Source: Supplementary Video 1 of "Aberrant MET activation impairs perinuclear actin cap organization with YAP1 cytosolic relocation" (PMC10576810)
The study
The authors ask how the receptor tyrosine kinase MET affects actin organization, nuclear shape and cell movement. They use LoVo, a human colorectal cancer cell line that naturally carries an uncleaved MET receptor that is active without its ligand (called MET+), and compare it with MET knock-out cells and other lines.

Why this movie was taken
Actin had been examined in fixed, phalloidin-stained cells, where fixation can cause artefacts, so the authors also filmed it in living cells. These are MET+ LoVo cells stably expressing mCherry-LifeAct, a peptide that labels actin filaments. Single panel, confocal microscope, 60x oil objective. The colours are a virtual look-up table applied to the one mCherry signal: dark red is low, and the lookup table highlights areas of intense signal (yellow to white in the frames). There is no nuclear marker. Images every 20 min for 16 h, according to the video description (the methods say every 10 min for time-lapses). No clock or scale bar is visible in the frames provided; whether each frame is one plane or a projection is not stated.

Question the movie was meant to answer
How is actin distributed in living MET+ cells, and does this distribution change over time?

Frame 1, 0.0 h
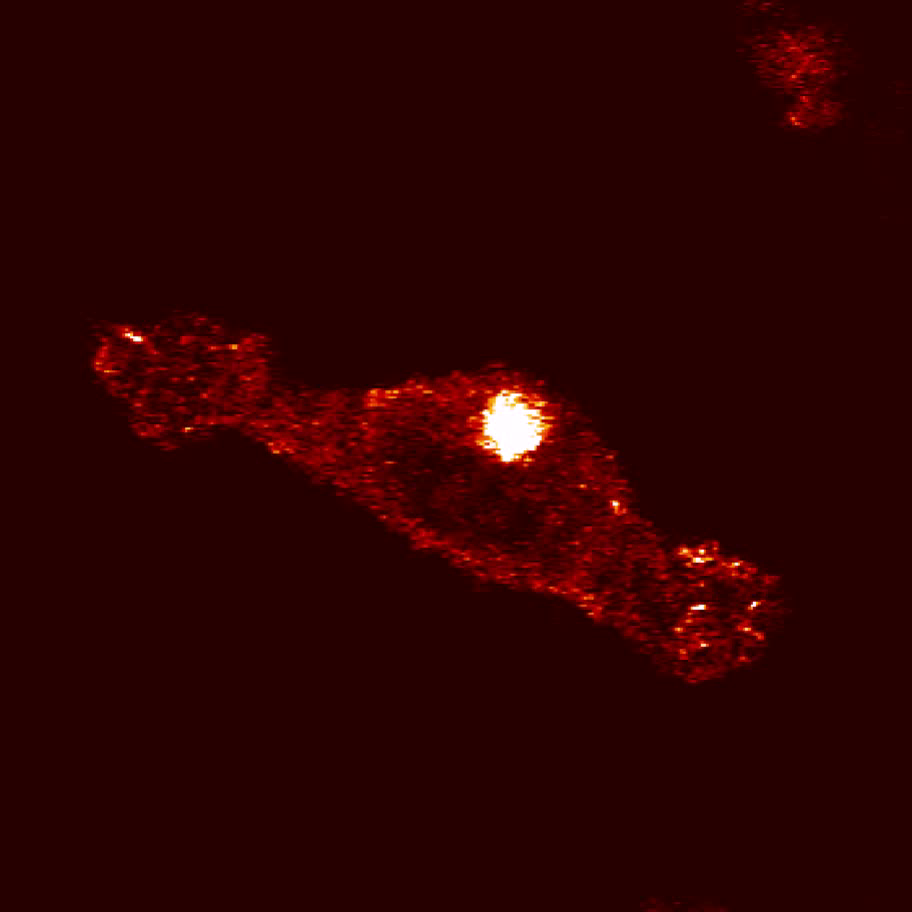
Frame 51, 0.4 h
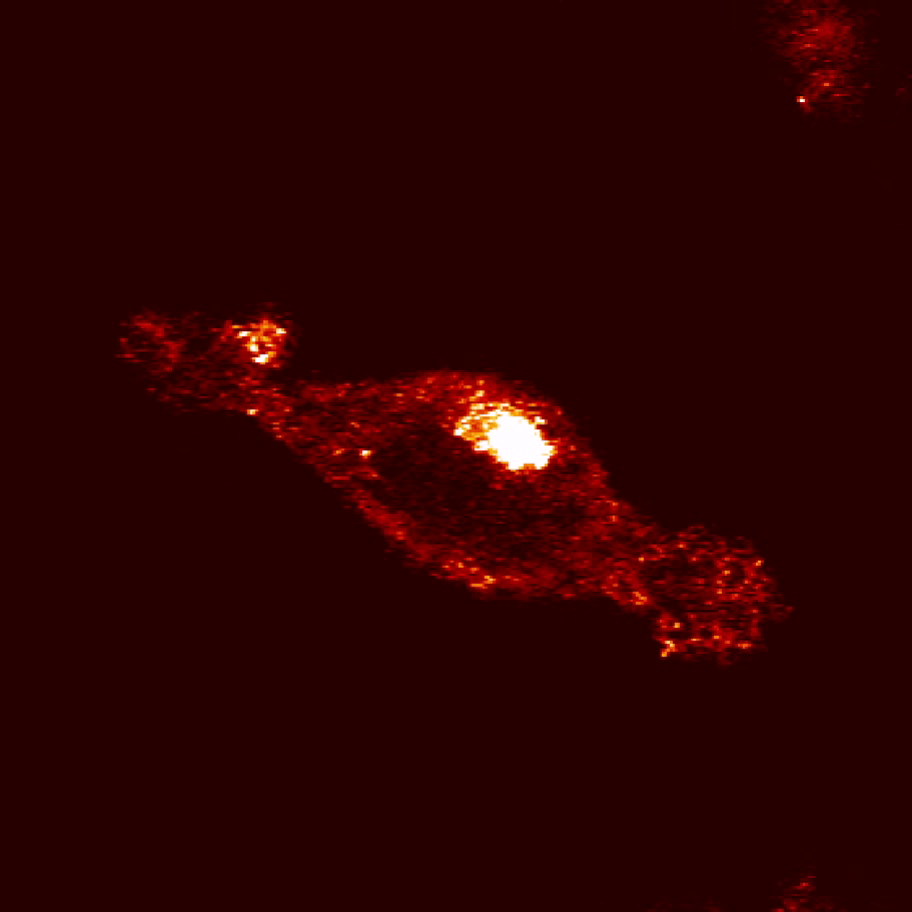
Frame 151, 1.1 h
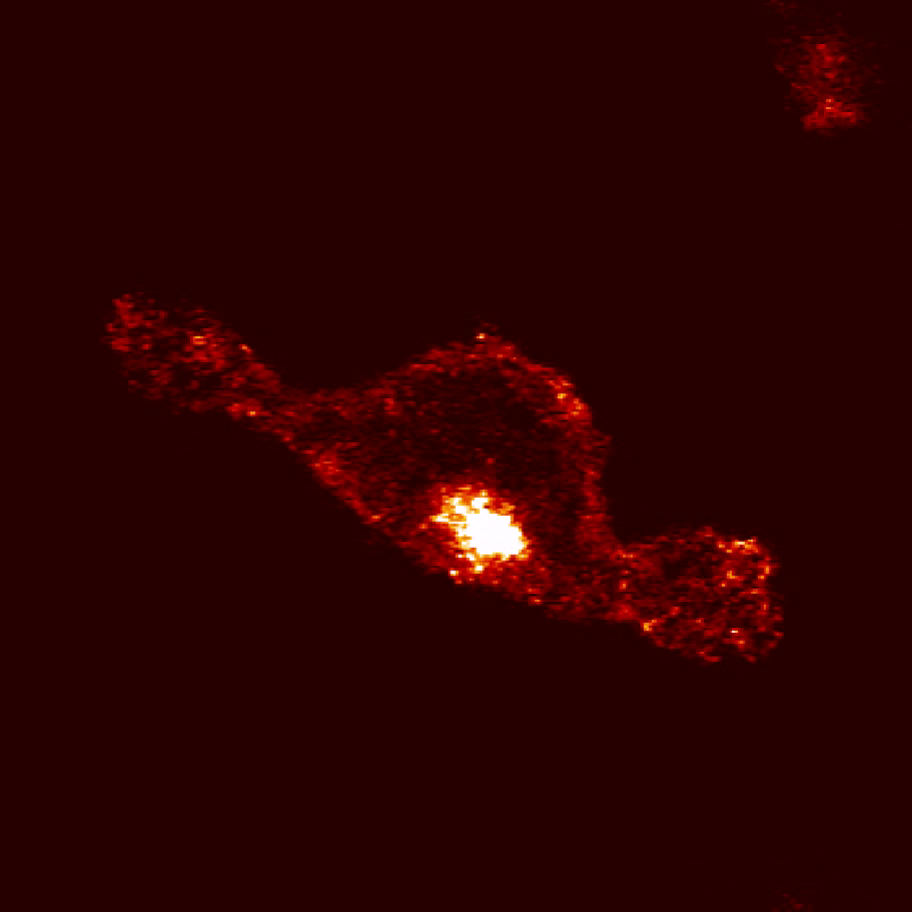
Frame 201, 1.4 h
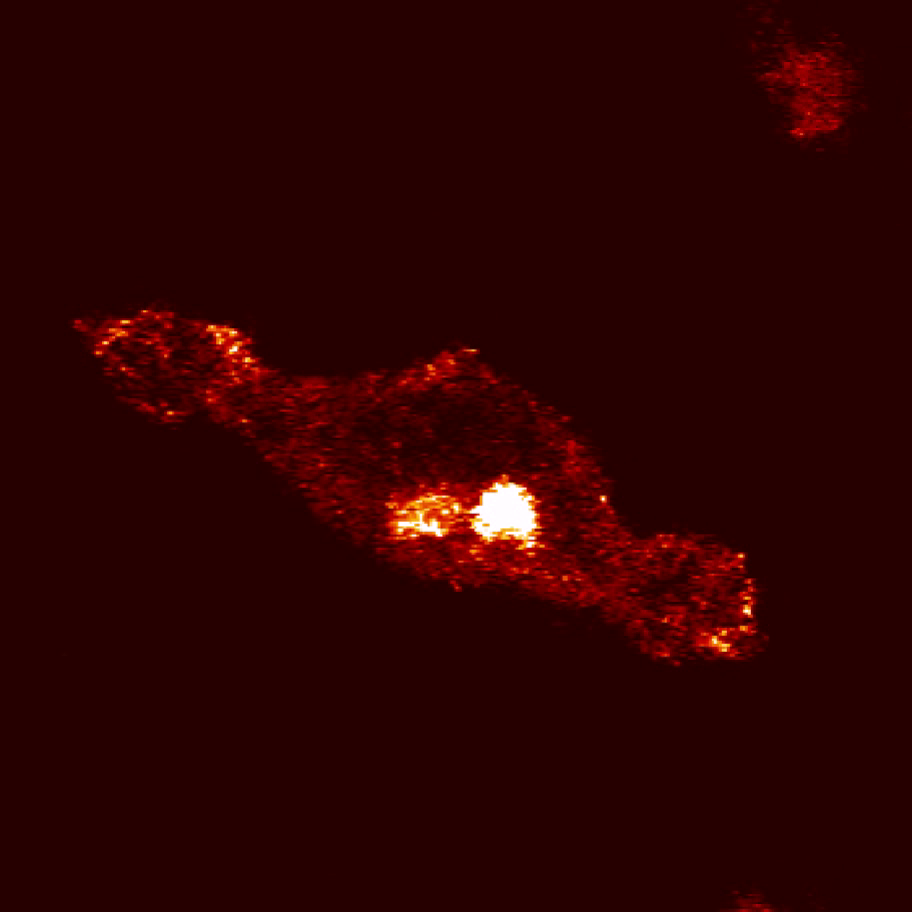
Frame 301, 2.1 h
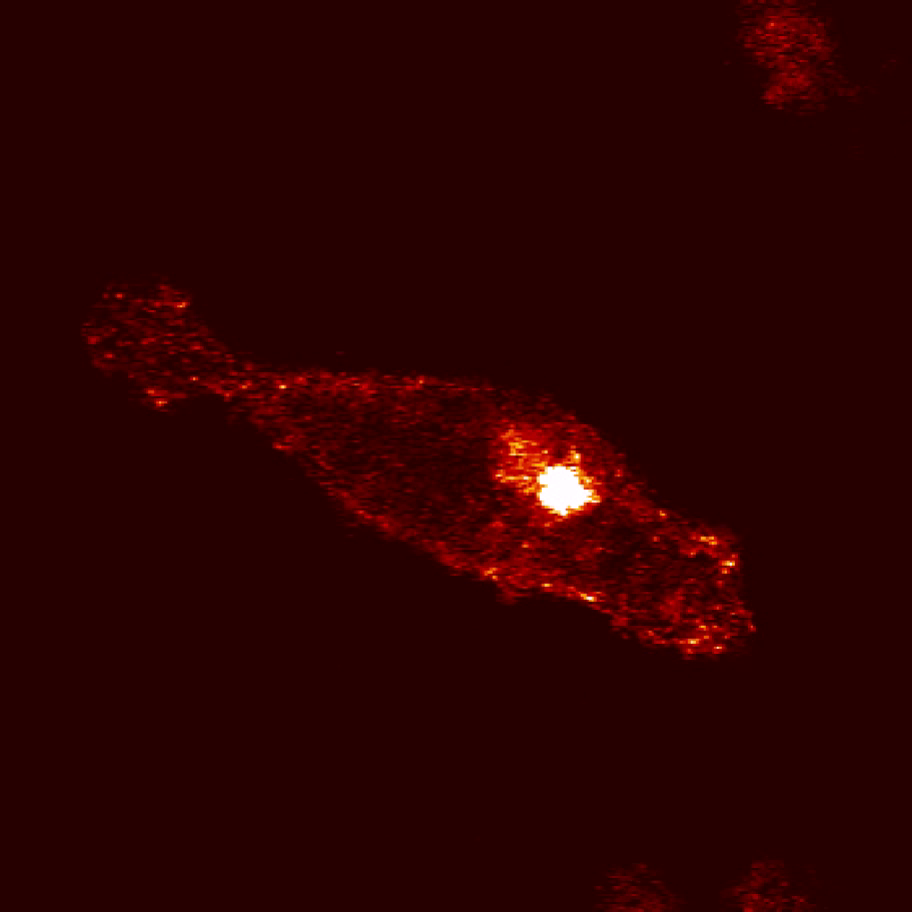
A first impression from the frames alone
The store may be a mobile surface domain, such as an apical-like actin cap, and not an internal cluster. The notes treat the store mainly as vesicles or an inclusion inside the cell. The frames also allow a patch of actin-rich cell surface: one compact core, a neighbouring granular or mesh-like patch, movement across the face of the dim oval, and a core that can dim in mid-passage (13.3 h). The notes also report a surface-attached round body that travels with it. Some single epithelial cancer cells are known to polarise alone and build one microvillus-rich cap. Microvilli or small ruffles seen end-on could give granules with dark gaps. This would be actin in a polarised surface domain steered by polarity and cortex flow. The frames cannot tell surface from interior, and a lysosomal or aggregate origin remains possible.

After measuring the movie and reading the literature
Moving actin mass lies inside, not on surface
In one MET-driven colon cancer cell the bright actin mass swings from side to side together with a small round body stuck to the cell surface, but in side view the mass lies under a layer of dim cytoplasm, so it is probably an internal or inward-folded compartment and not a cap on the outer surface; what it is made of was not tested in this cell.

The deciding tests, a z-stack, an impermeant membrane label and ERM staining of this cell, cannot be run on this file. What follows is one cell, and its depth is read from side views.

The first reader asked whether the bright LifeAct mass is a mobile apical cap on the surface. The ingredients are real. There is one compact core with a granular neighbour, and the brightfield version of the same cell shows a round surface body beside it. I marked the body by hand in 46 of 46 exposures. It stays a median 89 px from the core; shuffled frames never gave a median below 101. Core and body share a side in 44 of 46 frames, and the core moved the same way at 13 of 13 side-switches. With the body over the cell, the core dims in 5 of 6 frames (median 0.73) while the rest of the cell does not. Leaving the focal plane would explain this, but z was not measured.

A surface cap should lie on the rim when the body does. It does not: the bright core reached the LifeAct outline in 0 of 46 frames, with a weak mask in late frames, and in 36 side-view frames the gap below the rim held 8% of the core signal. No bright stalk crosses it.

Some results cut the other way. The gap carries extra brightfield texture (1.36x), which could be a channel or optical halo, so an open invagination remains possible (20%). In 5 of 6 passes the core sits 46-71 px to the side of the body, and the body was never clearly seen beneath the cell, so full rotation is not shown. The nucleolus lies opposite the core in only 21 of 30 frames; rolling is unresolved.

The 'apical' part comes from other cells in the source paper: microvillus-like profiles by TEM, phalloidin patches absent after MET knock-out and cavities in orthogonal views. The paper proposes internalised apical microvilli and describes patches rotating round the nucleus. The TEM patch and the Video 3 cavity lie near a neighbouring cell, so some may be lumens between cells. Comparable microvillus-rich internal vacuoles are known in MDCK and Caco-2; the Ls174T:W4 brush border and the pole of detached tumour cells are surface domains.

What I did not find in the passages read is only the coupling of core to surface body, in one cell. Its cause, and whether the body marks a pore, an extrusion or stuck debris, are untested.

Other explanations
1) Apical-like cap on the outer surface (first reader): about 10%. For: one actin-rich pole, a surface body that travels with it, dimming in 5 of 6 passes. Against: in side view it should lie at the rim under the body, and it does not.
2) Deep invagination still open at the body (surface in topology, interior in position): about 20%. For: near-fixed spacing; extra texture/granules in the gap. Against: no LifeAct-bright neck (gap brighter than flanks in 12 of 36); no surface label.
3) Lysosome or mCherry-LifeAct aggregate: about 10%. For: compact saturated blob, no marker. Against: phalloidin, which does not depend on the transgene, shows patches in other MET+ cells.
The remaining 5% is other or unknown.
Separate question, the cause of movement: rolling of the cell body versus movement of the patch round a still nucleus versus cortical flow is unresolved. The nucleolus is opposite the core in 21 of 30 frames (rho -0.54), which weakly favours rolling but also fits a nucleus pushed aside; 9 of 30 frames do not fit.

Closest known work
Nearest: PMC10576810 (source, opened): same cell; already reports actin patches interpreted as internalised apical microvilli that rotate round the nucleus. Left as new: only the coupling to the surface body, the dimming and the side-view depth, in one cell.
PMC13547361 (opened at passages): vacuolar apical compartments in MDCK and VAC-like structures in Caco-2, micrometre-sized internal vacuoles rich in microvilli and F-actin that can fuse with the membrane; differs in cause (calcium depletion) and line.
PMC6224091 (opened at passages): single Ls174T:W4 cells build a Lifeact-positive brush-border cap; a surface domain, induced by LKB1.
PMC5830403 (opened at passages): ezrin- and actin-rich pole in single detached tumour cells; those cells are not adhering.
PMC13412270 (opened at passages): review citing the MET/YAP actin-cap work; the passages read did not mention microvilli or the body.
PMC5894939 (not opened, abstract only): microvillus inclusion disease.

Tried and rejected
A cell mask from LifeAct failed in some late, bleached frames. A brightfield-texture mask gave core-to-edge 89 px, probably inflated by including the round body, and was not used for depth; the same mask set the cell centre for the side tests, so those carry its error. Global exponential detrending of core area was replaced by comparison with neighbouring frames and a rest-of-cell control. With the wider set of 12 bright-body frames dimming is weaker, 0.87 (p=0.011). A first local-dimming test crashed and was rerun. No LifeAct-bright stalk toward the body was found. Side-view frames were chosen partly by core-body spacing above 74 px, which may favour clear gaps. Micrometre scaling was left out because the scale bar and stated pixel size could not be reconciled with the video. Searches on lumina and LoVo vacuoles gave nothing closer.

